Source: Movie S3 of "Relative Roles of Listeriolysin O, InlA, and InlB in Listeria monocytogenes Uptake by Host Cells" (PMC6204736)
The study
The authors compare how three virulence factors of the bacterium Listeria monocytogenes (the toxin LLO and the surface proteins InlA and InlB) affect its attachment to and entry into human cells, including four hepatocyte lines.

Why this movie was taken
It is part of a check on whether hepatocytes respond to InlB, whose receptor is c-Met. Live human hepatocyte-line cells, most likely PLC5 by file order (Huh7 is possible), are kept at 37°C; no bacteria are present. Purified recombinant InlB (1 nM) is added 5 min after imaging starts; the label "+InlB" marks its presence. Single panel, transmitted light, no fluorescent marker: the methods say differential interference contrast (DIC), 63× objective, although the supplement says phase contrast. One frame every 20 s for 15 min (46 frames). Black arrows were drawn by the authors and point toward cell edges. Scale bar 10 µm.

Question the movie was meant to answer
Does adding InlB change the cells' surface or edges compared with before addition, and if so where and when?

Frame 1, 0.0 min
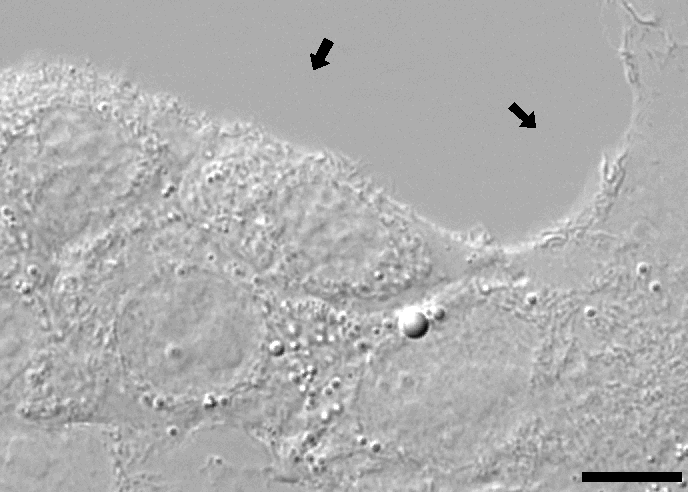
These human hepatocyte-line cells, probably PLC5, form a cohesive island bordering bare substrate. Only at that free border can a cell push membrane outward without meeting a neighbour, and that is where the authors' arrows point. Large nuclei, one with a clear nucleolus, sit in granular cytoplasm rich in organelles. The round, highly refractile bodies clustered between nuclei are probably lipid droplets, common in hepatocyte lines; the largest lies close to a cell boundary.

The experiment will test whether these cells sense InlB. In other cells, InlB binds c-Met, the hepatocyte growth factor receptor, and activates its kinase; PI3-kinase and Rac then drive Arp2/3-dependent actin branching, which lifts membrane into ruffles or extends lamellipodia. *Listeria* exploits this response to enter cells.

No InlB is present yet, so this is the resting state, though the edge is not bare. The cells on the left carry a fringe of fine, short projections, probably microvilli or small folds, while the thin, spread cell on the right has a concave margin with a few ridge-like folds, suggesting some baseline ruffling. A single frame cannot show whether these folds are moving, so a response must exceed the activity seen over the next five minutes.

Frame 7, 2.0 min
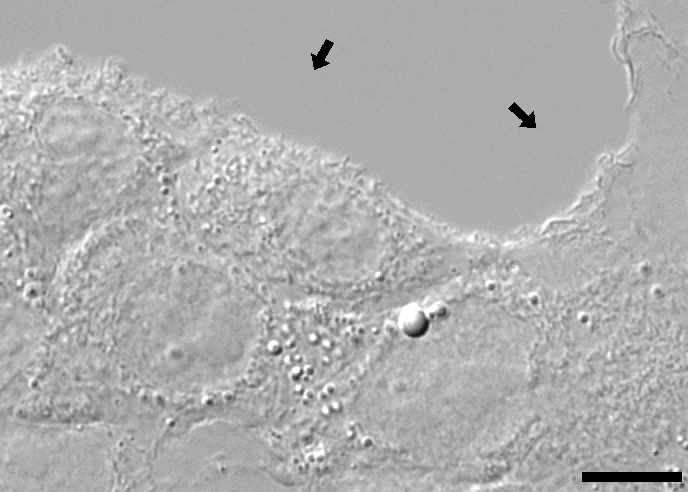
The cells ruffle spontaneously, before any InlB is present. Near the boundary between the two left edge cells, a thin projection stands about 3 µm out from the margin at 1.0 min, has bent into a curled fold by 1.3 min and is no longer distinct by 1.7 min. A smaller curled fold at the base of the concave margin, clear at 1.0 min, is also brief. The most persistent activity is at the far upper end of the spread right-hand cell: a faint sheet reaches ahead of a ridge there at 1.0 min, folds into a second ridge by 1.3 min and keeps reshaping to 2.0 min.

This rise, fold-back and loss within tens of seconds fits local bursts of actin assembly followed by collapse of the unattached membrane, perhaps sustained by serum factors or basal Rac activity. The free border hardly advances, so the protrusions are not becoming stable, spreading lamellipodia.

The left fringe is therefore at least partly dynamic folds rather than only stable microvilli. An InlB response must mean larger, longer-lived or more widespread ruffles. Inside, small droplets shuffle locally, consistent with ordinary organelle movement.

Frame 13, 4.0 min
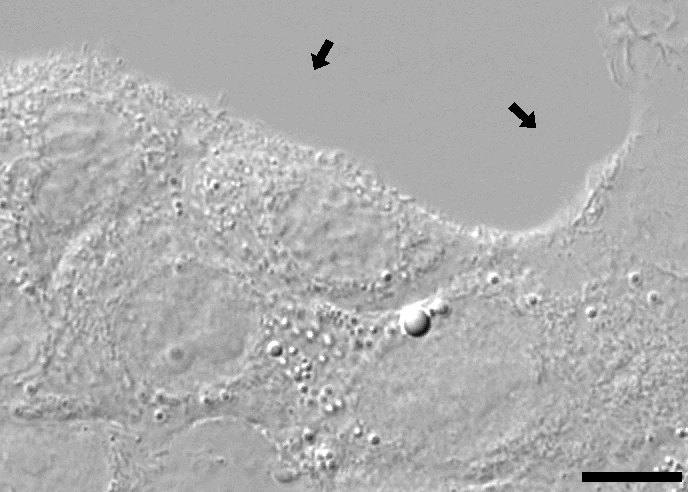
The cells are still showing baseline ruffling without InlB, and at one site it already runs as a cycle of extension and folding. At the far upper end of the spread right-hand cell, the long ridge of 2.0 min shortens and largely disappears by 2.7 min. A faint, thin sheet then reaches 1–2 µm farther over the bare substrate at 3.0 min, folds into a sharp, wavy ridge by 3.3–3.7 min, and gives way to new faint arcs at 4.0 min. Below it, the curled fold near the base of the concave margin flattens within about 40 s, leaving a smoother edge with a small patch of ridges higher up.

Local actin assembly probably pushes the thin membrane out at the upper site until it lifts and folds back, while folds elsewhere collapse. On the left cells, a small pointed fold near their boundary is clear at 3.0–3.3 min and then subsides, and fine spikes come and go.

This site stays active longer than those noted earlier, so neither persistent folds there nor repeated extending and folding can later be credited to InlB alone.

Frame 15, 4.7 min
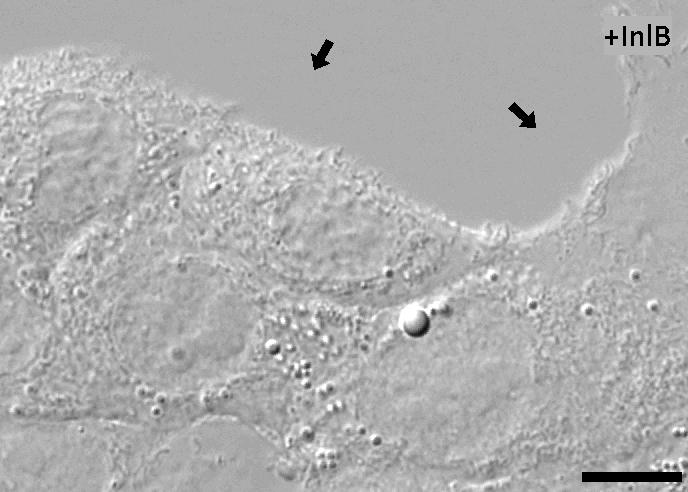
InlB is now marked as present, but the cells show no response clearly beyond their earlier ruffling. The label first appears here, so exposure has lasted no more than about 20 s and may not have begun, because neither focus nor light level has been disturbed. In HEp-2 cells, InlB-driven signalling downstream of PI3-kinase peaks only about 5 min after addition or later (PMC6747193), so a visible change is hardly expected yet.

At the base of the concave margin, where a curled fold came and went before, the membrane has raised a compact cluster of folds. The edge there was already slightly uneven at 4.3 min, so this probably began before InlB. The ridge patch higher on the spread cell has also become broader and more irregular. Meanwhile, the uppermost ruffle has drawn back about 2 µm, starting by 4.3 min, although the label hides part of it. That is the folding phase of its earlier cycle.

Actin assembly is probably still shifting between sites, so this frame serves as the last of the baseline. Whether the basal folds persist or spread will be more telling.

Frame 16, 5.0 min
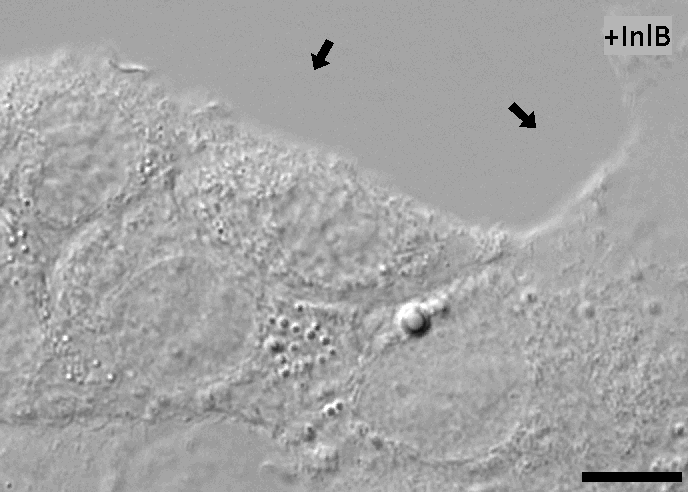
The cells still show no response that can be credited to InlB, about 20 s after the label appeared. The field dims slightly and the focus jumps in this frame, so InlB probably reached the dish only between 4.7 and 5.0 min. The exception worth following is a sharp, curved fold about 4 µm long at the free margin of the leftmost edge cell, where only fine fringe was visible at 4.7 min. Local actin assembly has probably lifted a sheet of membrane there, but spontaneous folds at this border rose just as quickly before InlB.

The focus shift limits the comparison: a different set of droplets is now sharp between the nuclei, while the large droplet has stayed in place. The focal plane has probably moved up, away from the substrate, disturbed by the addition. That could also reveal a fold that was already standing.

The smooth concave margin of the spread cell is therefore not evidence that its ridges collapsed, and the fate of the basal folds is unclear. Early c-Met signalling could be under way, but nothing here reports it.

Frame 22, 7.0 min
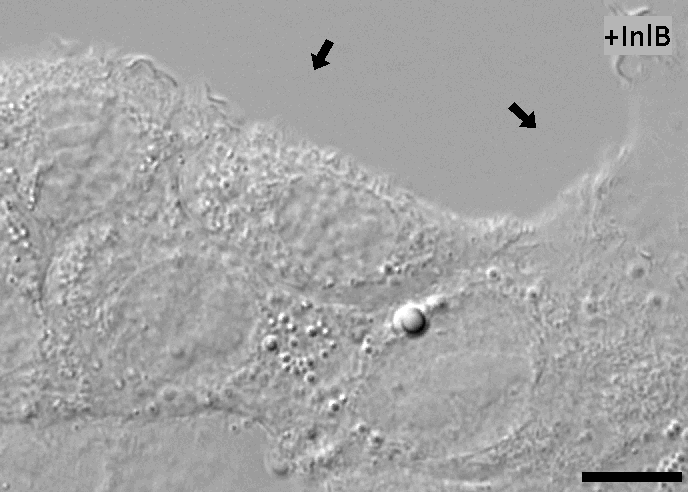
About two minutes after the label appeared, the leftmost edge cell is ruffling more than it did at any time before InlB, a possible first sign of the response. The fold seen there at 5.0 min was indistinct by 5.3 min and the free border stayed quiet to 6.0 min. A blurred bulge then grows on this cell from about 6.3 min, and by 7.0 min a long arched fold stands there, with another near the boundary with its neighbour. The focus changes little over these frames, so the folds are probably real growth, but both are distinct only in this last frame.

The spread cell raises a bright fold on its concave margin at 6.0 min, which thins by 6.3 min; several ridges occupy that area at 7.0 min. Its uppermost ruffle becomes prominent and curled from 6.7 min, where activity was already strong before InlB.

This timing would suit c-Met signalling through PI3-kinase and Rac. In HepG2 hepatocytes, ruffling induced by another *Listeria* protein, the toxin LLO, also began about 2 min after addition (PMC3207921). Spontaneous actin bursts could still coincide on one cell. The membrane is mainly folding rather than spreading. Persistence of the left-hand folds would strengthen the case for InlB.

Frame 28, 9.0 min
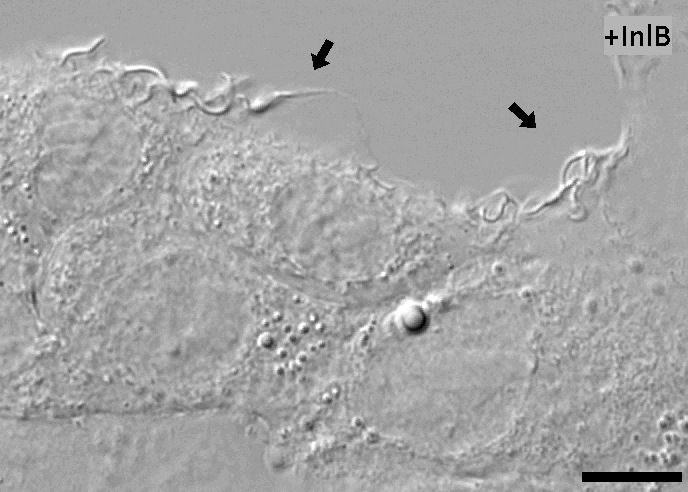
The cells now show a clear response: about 2.5 to 4 minutes after the InlB label appeared, ruffling has spread along most of the free border and exceeds anything in the baseline. The spread cell raises a fold on its concave margin at 7.3 min, which lengthens and becomes a tangle of loops by 9.0 min. The leftmost edge cell raises long folds by 7.7 min, and a loop near its boundary grows into a chain. By 8.3 min folds also occupy the base of the concave margin.

The middle edge cell also spreads. From about 8.3 min faint arcs appear ahead of its margin, and by 9.0 min a thin, organelle-free sheet reaches roughly 5 µm over bare substrate, so the membrane is no longer only folding.

Near-simultaneous activation of several cells fits soluble InlB engaging c-Met, probably with Rac and Arp2/3 driving actin assembly, though neither is visible. Individual folds still remodel within 20–40 s, while nuclei and droplets largely stay put. Without a buffer-only control, a response to the addition itself remains possible.

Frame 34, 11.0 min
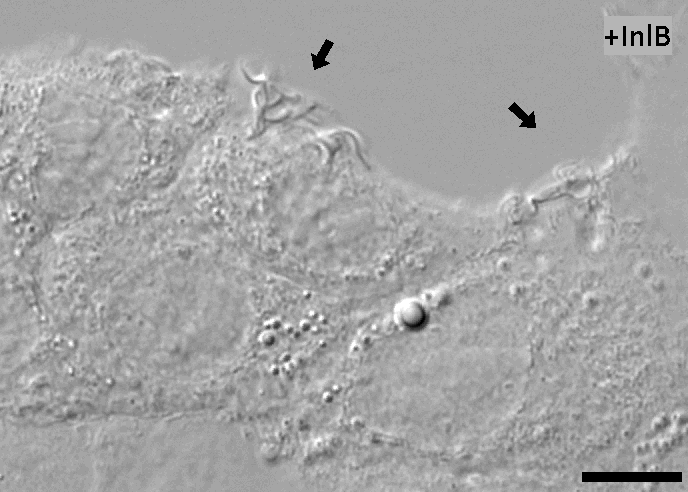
The cells keep up the strong ruffling 4 to 6 minutes after the InlB label appeared, but activity is now concentrating on the middle edge cell, where protrusion cycles rather than advancing steadily. Its thin sheet has folded into a long ridge by 9.3 min and drawn back toward the cell body by 9.7 min. A faint new arc extends at 10.0 min, becomes broad arched folds at 10.3 min, then compacts into a knot and a mesh at the margin by 11.0 min. The sheet seen at 9.0 min was therefore not lasting spreading.

Repeated actin assembly at the edge, poor attachment to the substrate and rearward folding would explain this roughly one-minute cycle.

The leftmost cell loses its tall folds, mostly between 10.3 and 11.0 min, while the spread cell's tangle shrinks; a focus change at 11.0 min may exaggerate both. Pale patches behind the spread cell's folds could be fluid-filled vacuoles (macropinosomes), but none is resolved forming.

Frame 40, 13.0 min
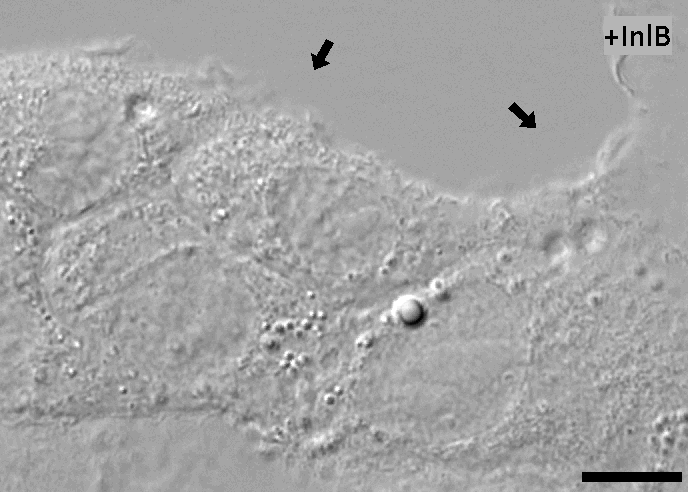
The ruffling response is subsiding along most of the free border 7 to 8 minutes after the InlB label appeared, while fluid-filled vacuoles become distinct inside the cells. The middle edge cell gathers its mesh into a long ridge with a box-like loop by 11.7 min, then shrinks it stepwise to a small loop at 12.3 min and a low fringe by 13.0 min. The spread cell's concave margin flattens too, but its uppermost end keeps a curled fold, and a low fold stands on the leftmost cell. Blurred, low protrusions still project from the leftmost and middle cells at 12.7–13.0 min, so protrusion is weaker rather than absent, and slight defocus may exaggerate the quiet.

Two round bodies about 3 µm wide sharpen behind the spread cell's former tangle, and another in the leftmost cell. Their shading is opposite to the lipid droplets', indicating fluid less refractile than cytoplasm. This strengthens the earlier macropinosome suggestion, though no ruffle is seen closing into one and focus may aid their visibility.

Actin assembly has probably waned, perhaps as activated c-Met is internalized; this could be a lull.

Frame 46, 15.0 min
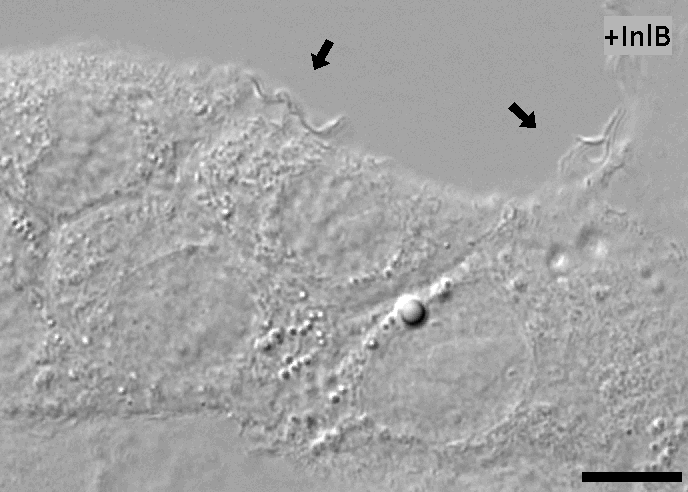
The ruffling has resumed, so the quiet at 13.0 min was a lull rather than the end of the response, and the cells can still drive strong protrusion about 10 minutes after the InlB label appeared. Near its boundary with the leftmost cell, the middle edge cell extends a faint arc at 14.0 min. Its thin, organelle-poor sheet widens by 14.3 min, curls at 14.7 min and becomes a wavy ridge about 10 µm long by 15.0 min. This repeats the earlier extend-and-fold cycle. The spread cell rebuilds ridges on its concave margin from 14.3 min, then raises tall loops, while the leftmost cell flattens.

Renewed local actin assembly, probably from continuing c-Met signalling, would explain this; the waning I suggested was temporary.

The leftmost cell's vacuole fades by 15.0 min, through shrinkage or focus, while the spread cell's pair persists.

Overall, ruffling after InlB exceeds baseline at the free border, but net spreading is small and a buffer-only control is still missing.

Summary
These cells, probably PLC5 hepatocytes, continually lift and fold membrane at their free border, most likely through local actin assembly. Before InlB (0–4.7 min), small folds came and went within tens of seconds, while the spread cell's upper end repeatedly extended a faint sheet and folded it back. The InlB label appeared at 4.7 min; a dimming and focus jump by 5.0 min suggest the addition fell between them. The border stayed quiet to 6.0 min apart from brief folds, then the leftmost cell began to protrude and stood clearly above its baseline at 7.0 min. From 7.3 to 9.0 min, ruffling became larger and spread across several edge cells, and the middle edge cell extended a thin sheet about 5 µm. This sheet folded back by 9.7 min, and another became a mesh by 11.0 min. Ruffling ebbed around 13.0 min, though low protrusions remained, and resumed from 14.0 min, with a ridge about 10 µm long on the middle cell and tall loops on the spread cell at 15.0 min. Vacuoles became distinct behind the spread cell's ruffles. The timing fits InlB activating c-Met, then PI3-kinase and Rac, as known from other cells, but the movie shows none of these molecules.

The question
Yes: after InlB, the cells ruffle more strongly than before, at the free border rather than uniformly over their surface. The increase begins on the leftmost cell about 2 minutes after the label appears, involves several cells by about 4 minutes, and comes in bouts to the end. It is strongest on the middle edge cell near its leftmost neighbour and on the spread cell's concave margin, where the arrows point. Compare 0.0 and 4.0 min with 9.0, 11.0 and 15.0 min. The focus jump alone does not explain it, because the border was still quiet afterwards at the new focus. The movie clearly shows the change but only partly answers whether InlB caused it, because it follows one field and lacks a buffer-only control. The paper's movies of the other lines show similar rises in (by file order) HepG2 and Hep3B cells and a weaker one in Huh7, but they too have the disturbance at addition and no buffer-only control.

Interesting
First, the middle edge cell protrudes in cycles: sheets extend, fold back and re-form at nearly the same place, with a lull between bouts. The spread cell's upper end did the same on a smaller scale before InlB, so InlB may amplify an existing cycle rather than create one. Poor adhesion or feedback on Rac could explain the cycling. The cycling is clear, its cause is a guess. Adhesion and Rac reporters, or a more adhesive substrate, would test it.

Second, two fluid-filled vacuoles about 3 µm wide persist behind the spread cell's ruffles, first visible as pale patches at 10.3–10.7 min. They may be macropinosomes, meaning that InlB drives fluid uptake; I am moderately sure, since no closure was seen. Fluorescent dextran with and without InlB, or a c-Met inhibitor, would test this.

Third, the base of the concave margin creeps outward about 2.5–3.5 µm over the movie after allowing for drift of about 1 µm. It was already moving before InlB, and at some points it seems to quicken afterwards, so whether InlB changes its pace is open. It could be gap closure by crawling or an actomyosin cable. I am fairly sure of the advance, not the mechanism. Longer movies with and without InlB, and with Arp2/3 or myosin inhibition, would separate these.

